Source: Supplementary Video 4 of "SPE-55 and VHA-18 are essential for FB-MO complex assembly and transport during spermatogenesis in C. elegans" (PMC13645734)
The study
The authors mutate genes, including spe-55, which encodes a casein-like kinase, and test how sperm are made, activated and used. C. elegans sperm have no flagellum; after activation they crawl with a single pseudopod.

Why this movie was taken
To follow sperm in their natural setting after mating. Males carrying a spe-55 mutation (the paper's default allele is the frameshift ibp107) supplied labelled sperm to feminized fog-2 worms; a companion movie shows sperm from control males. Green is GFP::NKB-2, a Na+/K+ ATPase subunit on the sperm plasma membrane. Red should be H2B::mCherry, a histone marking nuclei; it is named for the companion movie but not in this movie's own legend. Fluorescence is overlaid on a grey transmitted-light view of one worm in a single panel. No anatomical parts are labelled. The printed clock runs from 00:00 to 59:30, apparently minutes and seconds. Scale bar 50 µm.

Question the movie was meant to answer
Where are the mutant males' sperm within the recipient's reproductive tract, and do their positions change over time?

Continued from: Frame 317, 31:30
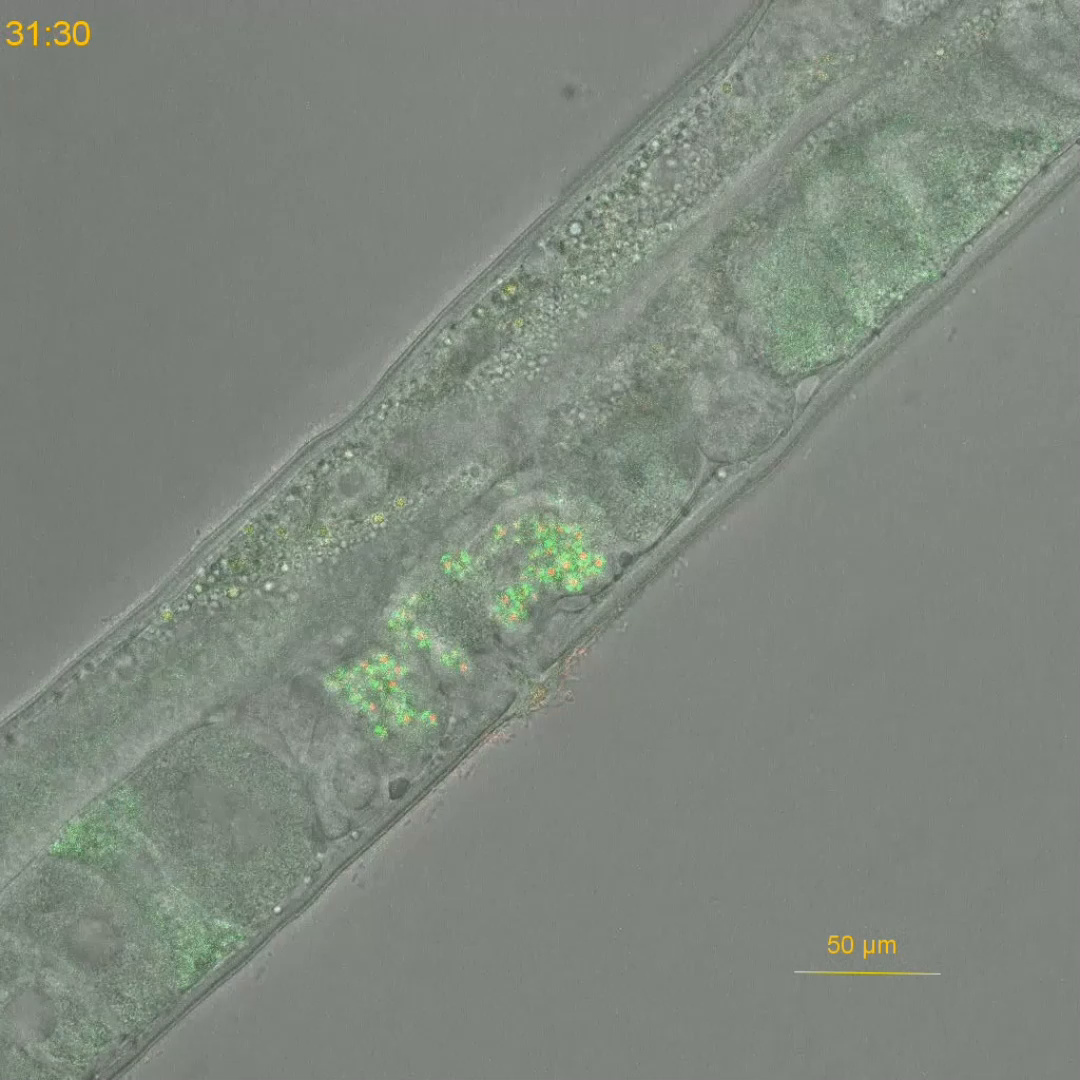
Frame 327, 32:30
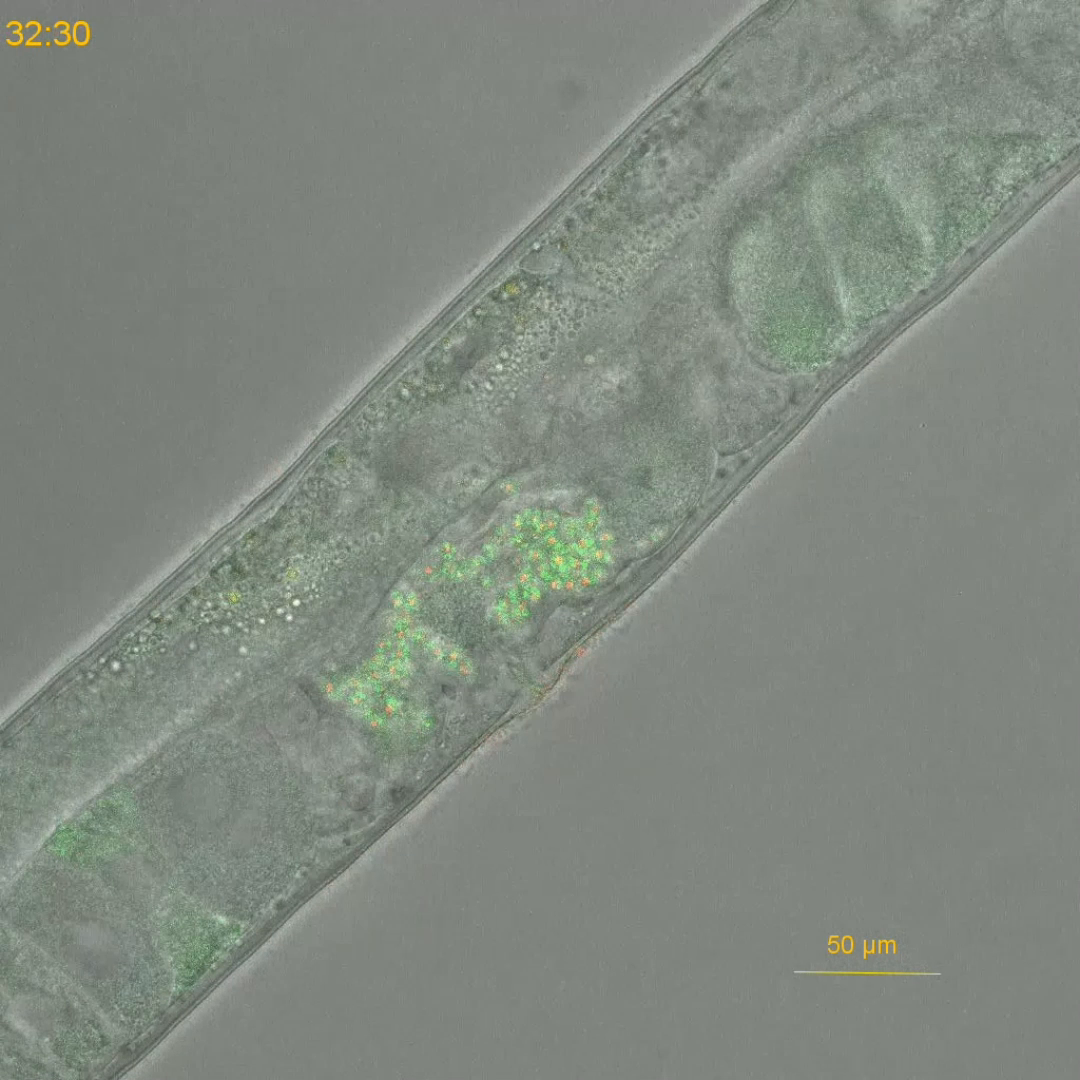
The *spe-55* mutant sperm remain packed in the uterus, with neither group gaining real ground toward its oocytes. The upper group's front stays against the same rounded body. More sperm now show in the bridge and along the gut-facing uterine wall, but they appear as the worm relaxes its gut-side flex and the oocyte boundaries sharpen, so this is probably a new layer of the pool. Faint GFP::NKB-2 specks also appear beside the body wall ahead of the upper group, near where the lone sperm sat. They may be that cell or a neighbour returning to focus, which is no evidence of fresh migration.

The rounded body ahead of the upper group shows finely granular contents, a smooth edge and, around 32:00, a distinct centre. I called it a possible spermatheca–uterus junction, but it could instead be an oocyte that was ovulated before filming began.

The rounded lower oocyte again shows a vague smooth area, weakening the maturation reading further. Neither row ovulates.

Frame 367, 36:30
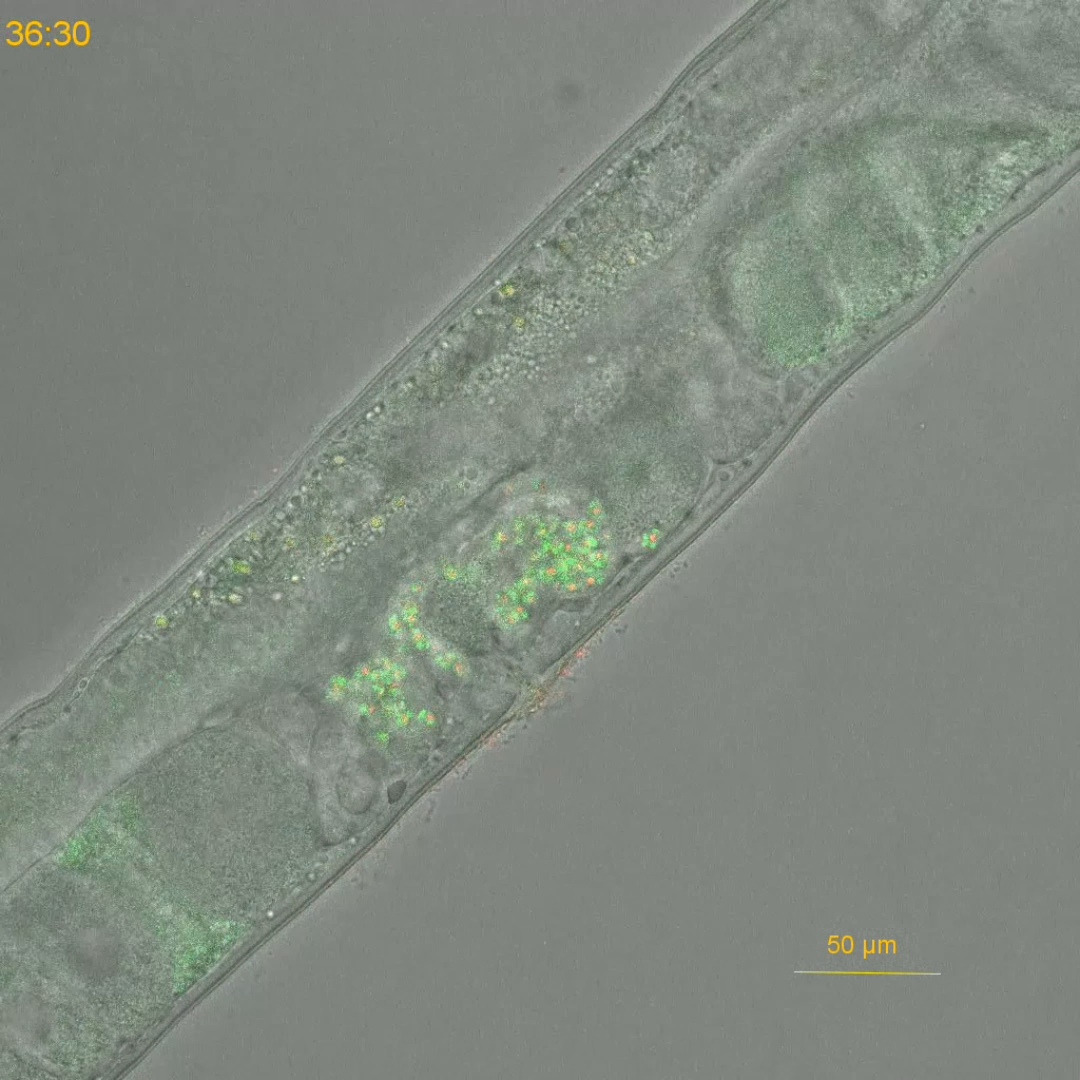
The *spe-55* mutant sperm are still retained in the uterus after another four minutes, with neither group advancing toward its oocytes. The upper group's front stays against the granular rounded body. The faint specks ahead of it now resolve into probably two sperm beside the body wall, at least one with a clear nuclear spot. They brighten in place, so they probably came into focus rather than crawled there; these are probably the pair seen at 22:30. The bridge and lower group thin slightly as the gut granules and oocyte boundaries change, again suggesting a different layer.

The folded cells between the lower group and its oocytes, probably spermatheca, are now sharper and contain no visible sperm.

The first lower oocyte shows one or two smooth patches around 33:00, the larger one disc-like, that fade by 36:30. If that disc was its nucleus, my earlier maturation reading was wrong. The fading could mean late envelope breakdown, but the changing plane explains it as well. Neither row ovulates.

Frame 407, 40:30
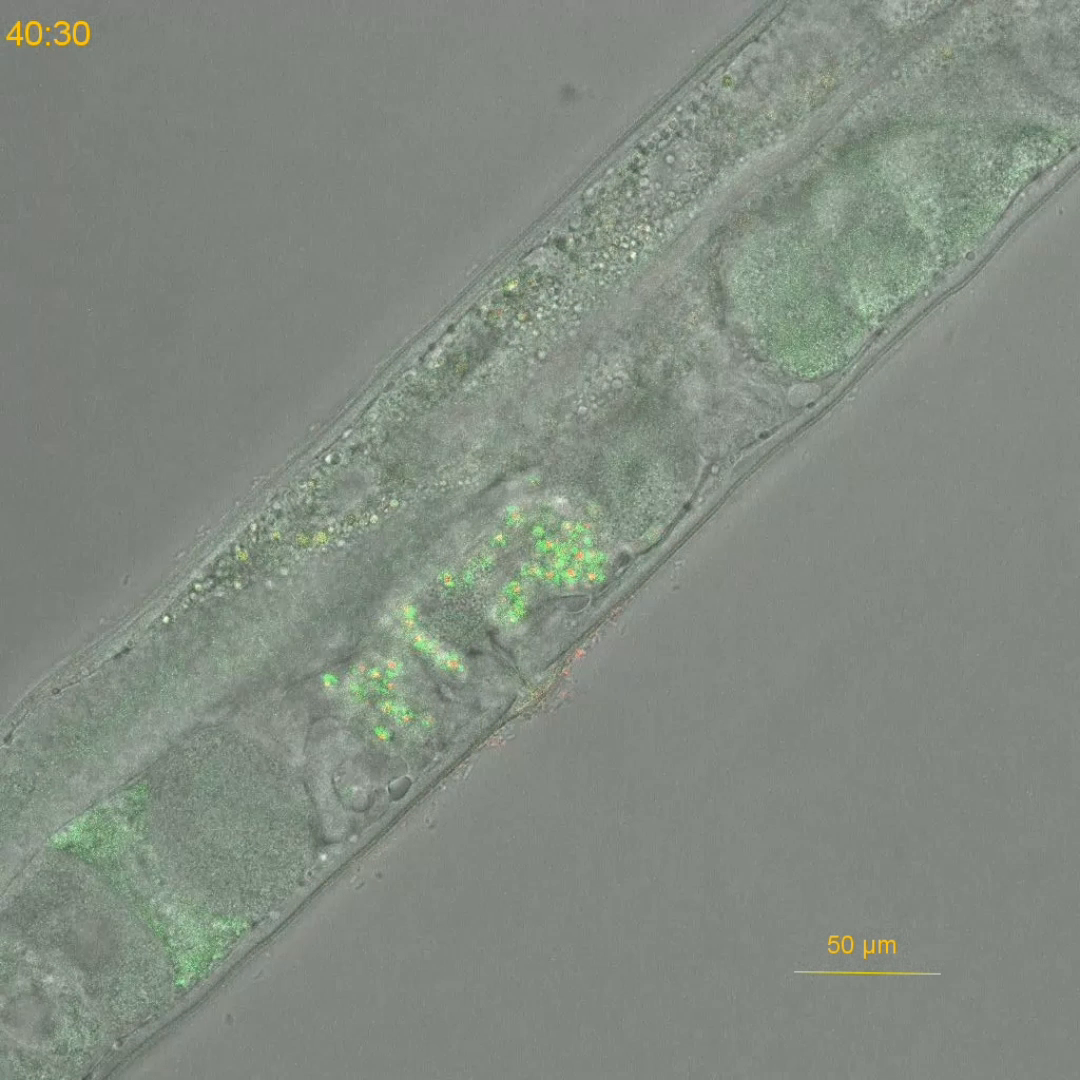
The *spe-55* mutant sperm remain in the uterus for another four minutes, and neither group advances toward its oocytes. The sperm at the lower group's gut-facing corner, probably the same cell throughout, and those at both ends of the bridge hold their places within about a cell width, so these cells are not crawling persistently. Between them, the bridge resolves into a short file of sperm running toward the vulval side, as the lower group thins and the tiny cluster beside the body wall fades. The vulval cleft and deeper oocyte nuclei sharpen over the same minutes, so a drifting plane probably explains most of this, although local shuffling within the file is possible. The folded probable spermatheca beside the lower row still holds no clear sperm.

The rounded lower oocyte stays uniformly granular with no visible nucleus, while the two behind it show nuclei clearly. That contrast partly restores the case for maturation, but a nucleus out of plane remains possible, and neither row ovulates.

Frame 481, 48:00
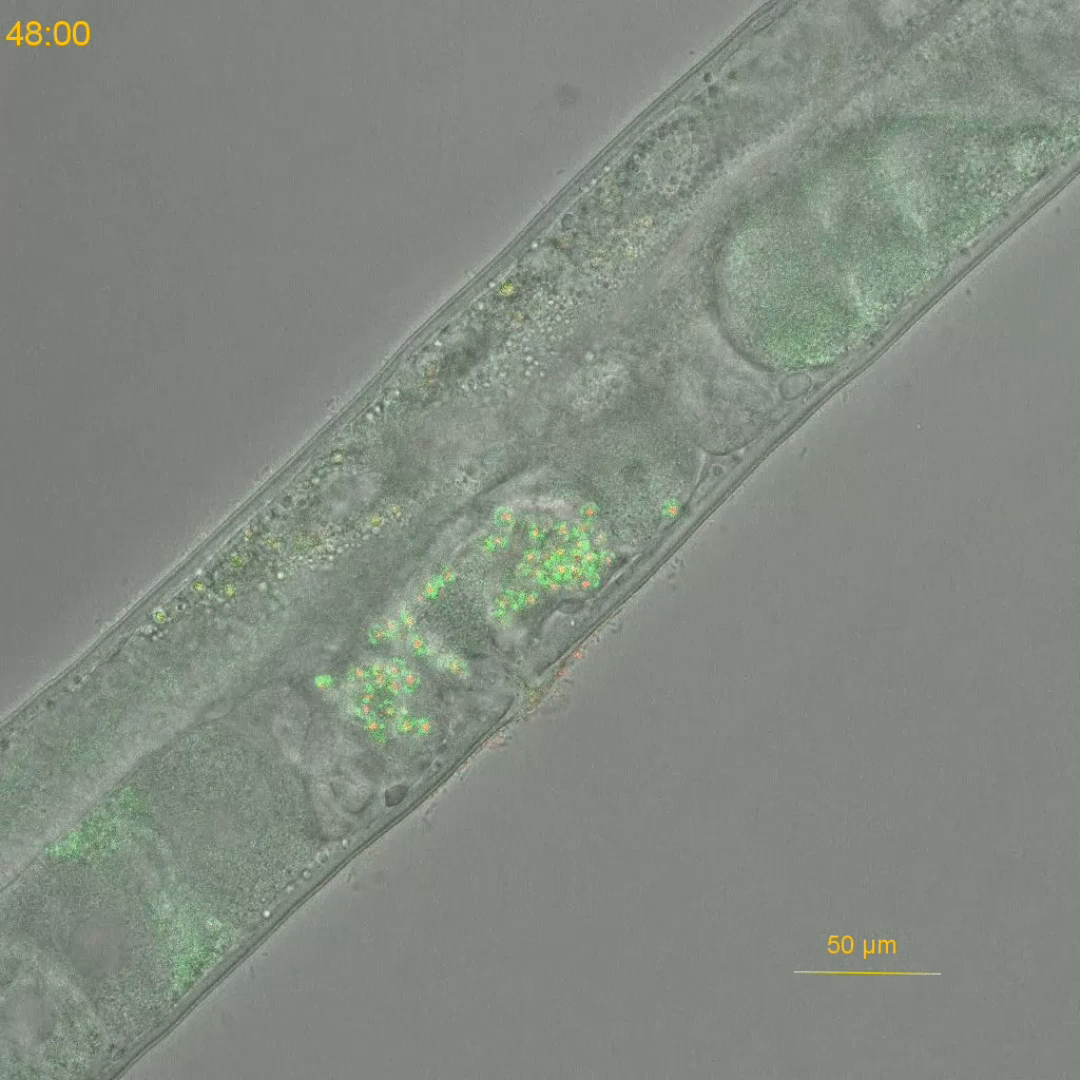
The *spe-55* mutant sperm remain in the uterus for another seven and a half minutes, and neither group advances toward its oocytes. The upper front stays against the granular rounded body, and the sperm at the lower group's gut-facing corner holds its place within about a cell width. The lower group and bridge look fuller from 44:00, but gut granules change too, so another layer is probably in view.

One sperm beside the body wall does shift. A sperm with a nuclear spot comes into view at 42:30 between the rounded body and the body wall, about a cell width ahead of the faint signal seen at 40:30, and by 48:00 it lies some 5–6 µm nearer the oocytes. The advance is gradual and in focus, roughly 1 µm per minute, so slow creep or a passive push along the wall is more likely than a change of plane. Uterine sperm in normal matings average about 8.6 µm per minute [PMC3561059], so this is far from productive crawling. Whether it is the earlier cell is uncertain, because nothing was visible there around 42:00. Well-resolved edge sperm look round, without evident pseudopods, though this resolution could miss them.

The first lower oocyte still shows no nucleus, and neither row ovulates.

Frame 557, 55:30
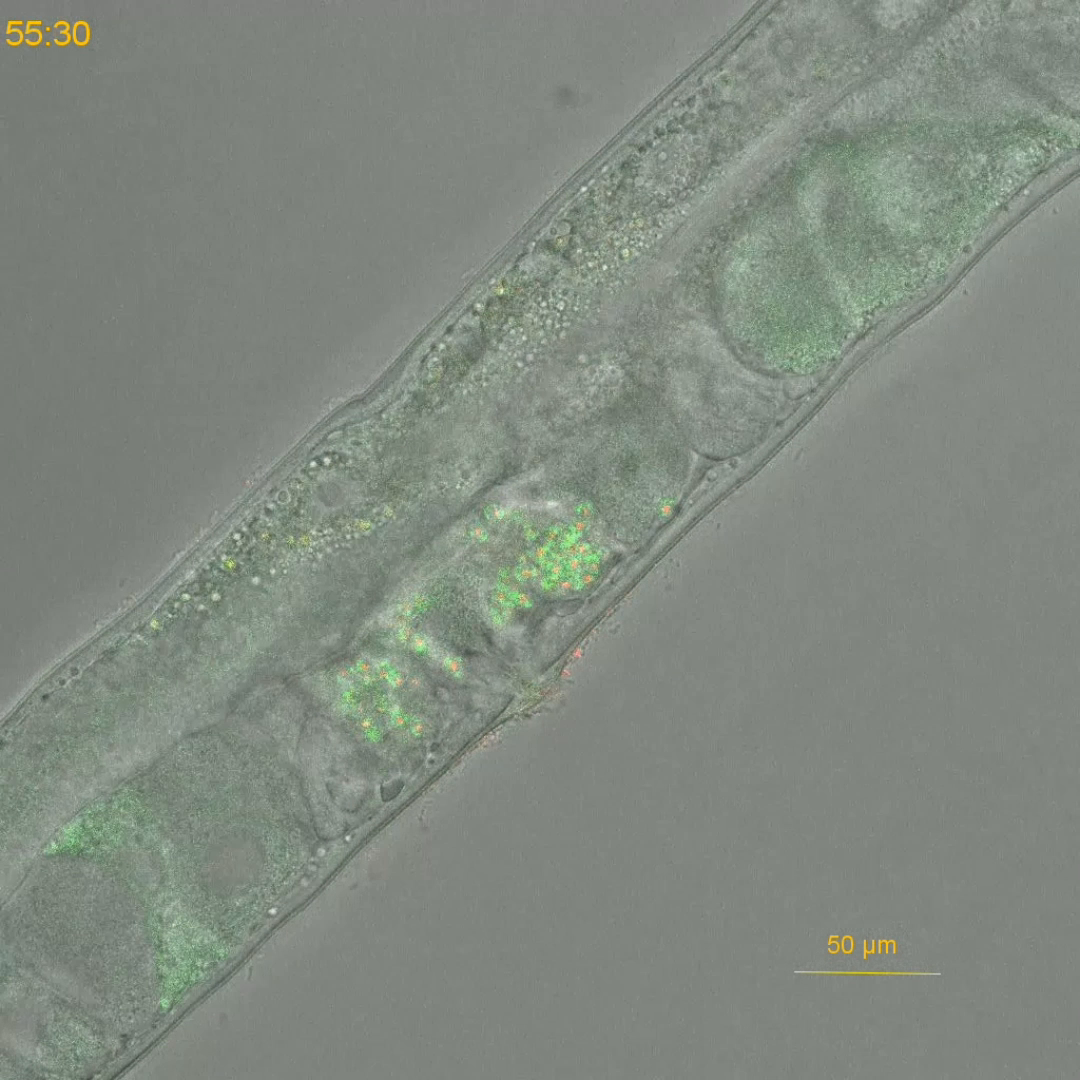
The first oocyte of the lower row probably still has its nuclear envelope. A smooth disc emerges in it by 54:00 and is distinct at 55:30, nearer the body wall than the oocyte's centre, while the nucleus of the oocyte behind it fades from this plane. My earlier maturation reading was therefore probably wrong: this nucleus moved across its cell in the first minutes and most likely then lay out of plane. Neither row ovulates, so sperm presence has not visibly triggered ovulation here. Weak MSP signalling is one possible reason. Mounting for imaging can also suppress ovulation, but the control-mated worm in the companion movie ovulates while being imaged.

The *spe-55* mutant sperm stay in the uterus. The sperm between the granular rounded body and the body wall ends within about 1 µm of where it was at 48:00, so its earlier slow shift toward the oocytes has stopped. The file beside the vulva also keeps its vulva-facing end in place through two gut-side flexes. The sperm at the lower group's gut-facing corner dims in place and is lost by 55:30, probably going out of focus, as none appears in the probable spermatheca beyond.

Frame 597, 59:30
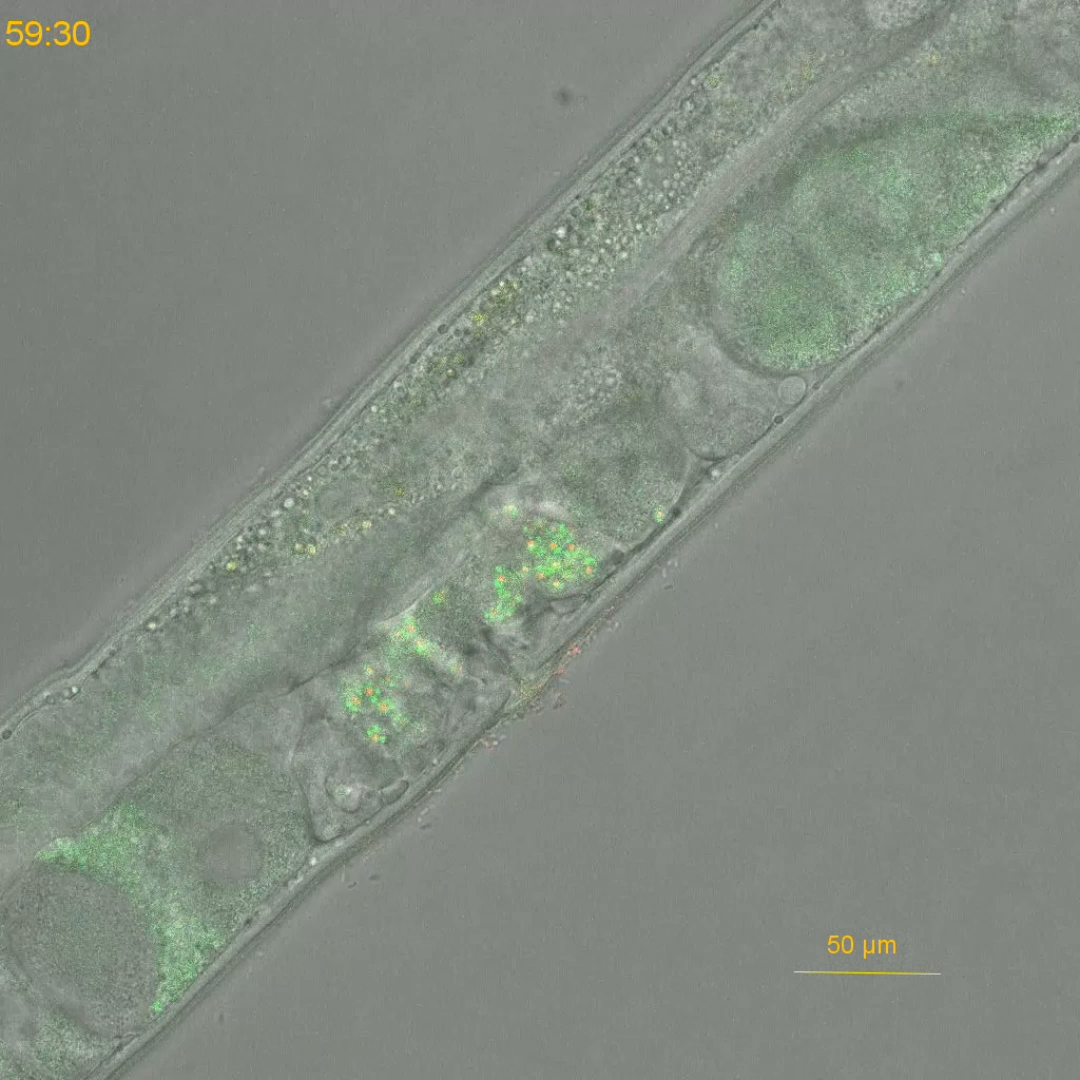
The *spe-55* mutant sperm end the hour where they began, in the uterus on both sides of the vulva, with neither group gaining ground toward its oocytes. The upper cluster's front stays against the granular rounded body. The sperm beside the body wall dims but remains within about a cell width of its 55:30 position. The file's vulva-facing sperm holds its place through 58:30, then fades at 59:30 as the gut granules change and the worm straightens, probably because the plane shifted. A small bright spot is visible again in the probable lower spermatheca, where the speck of 07:00 to 10:00 lay. It still lacks a clear nuclear spot, so it does not count as an arrived sperm.

The first lower oocyte keeps a distinct nucleus throughout, strengthening the case against maturation, and neither row ovulates.

The hour therefore supports uterine retention without productive migration. In the companion movie, control sperm fill a spermatheca beside dividing embryos, so the retention probably reflects the *spe-55* mutation, although this is one worm of each kind. Whether *spe-55* loss impairs activation, pseudopod motility or guidance remains unresolved here.

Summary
In *C. elegans*, ejaculated sperm normally activate in the uterus, extend an MSP-driven pseudopod and crawl to the spermathecae, where oocytes are fertilized. Here the *spe-55* mutant sperm did not visibly make that journey. At 00:00 they lay in the uterus on either side of the vulva, outlined by GFP::NKB-2 around compact nuclear spots. At 59:30 they were still there.

Large apparent rearrangements (around 08:30–11:00 and 31:00) coincided with changes in gut granules and tissue outlines, and earlier arrangements returned, so they probably reflect different depths through one pool. In steadier stretches, such as 11:00–20:00, edge sperm held position within about a cell width, even when the worm flexed. The one clear shift was a single sperm beside the body wall, which moved some 5–6 µm toward the upper oocytes between 42:30 and 48:00 and then stopped. Normal uterine sperm average about 8.6 µm per minute [PMC3561059].

No ovulation was seen. The nucleus of the lower row's leading oocyte moved about 18 µm within its cell by 04:30 and was lost from view after 06:30, so I considered maturation. A distinct nucleus from 54:00 to 59:30 makes that reading probably wrong. Pseudopods were not resolved.

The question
The movie answers clearly for the bulk of the visible sperm: they are in the uterus on both sides of the vulva, and they do not advance toward either oocyte row. Frames 00:00, 25:30, 32:30 and 59:30 show this in comparable planes. The whole preparation drifts slightly, but the upper group gains no ground on its oocytes. Frame 10:30 shows another depth, not dispersal. In the companion control movie, sperm pack a spermatheca, which supports a defect in the mutant sperm, from one worm of each kind.

It answers only partly for individual sperm. The drifting single plane breaks tracks, hides local shuffling and could miss a few sperm in the spermathecae, where none was convincingly seen. It cannot separate failed activation from failed motility or guidance.

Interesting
1. Neither oocyte row ovulates in an hour despite abundant sperm; mated worms normally ovulate about every 20–25 minutes per arm. The control-mated worm ovulates during its own movie, an oocyte filling its spermatheca by about 12:30, so imaging alone is a less likely cause. Mutant sperm may release too little MSP, or lie too far from the oocytes. The absence is fairly certain, the cause is not. Film more matings of each kind, then stain for MSP and for activated MAPK in oocytes.

2. A granular rounded body lies between the upper sperm and their oocytes throughout. It could be a previously ovulated oocyte or the spermatheca–uterus junction, and might obstruct sperm. Its identity is uncertain, and obstruction would not explain the lower group. Use a spermathecal marker, DNA stain and z-stacks.

3. Sperm keep their arrangement through repeated body flexes, so they may adhere to each other or to the uterine wall, or be confined by folds. I am moderately sure they stay put and unsure why. Fast z-stacks during flexing, dissected sperm and electron microscopy could test adhesion.

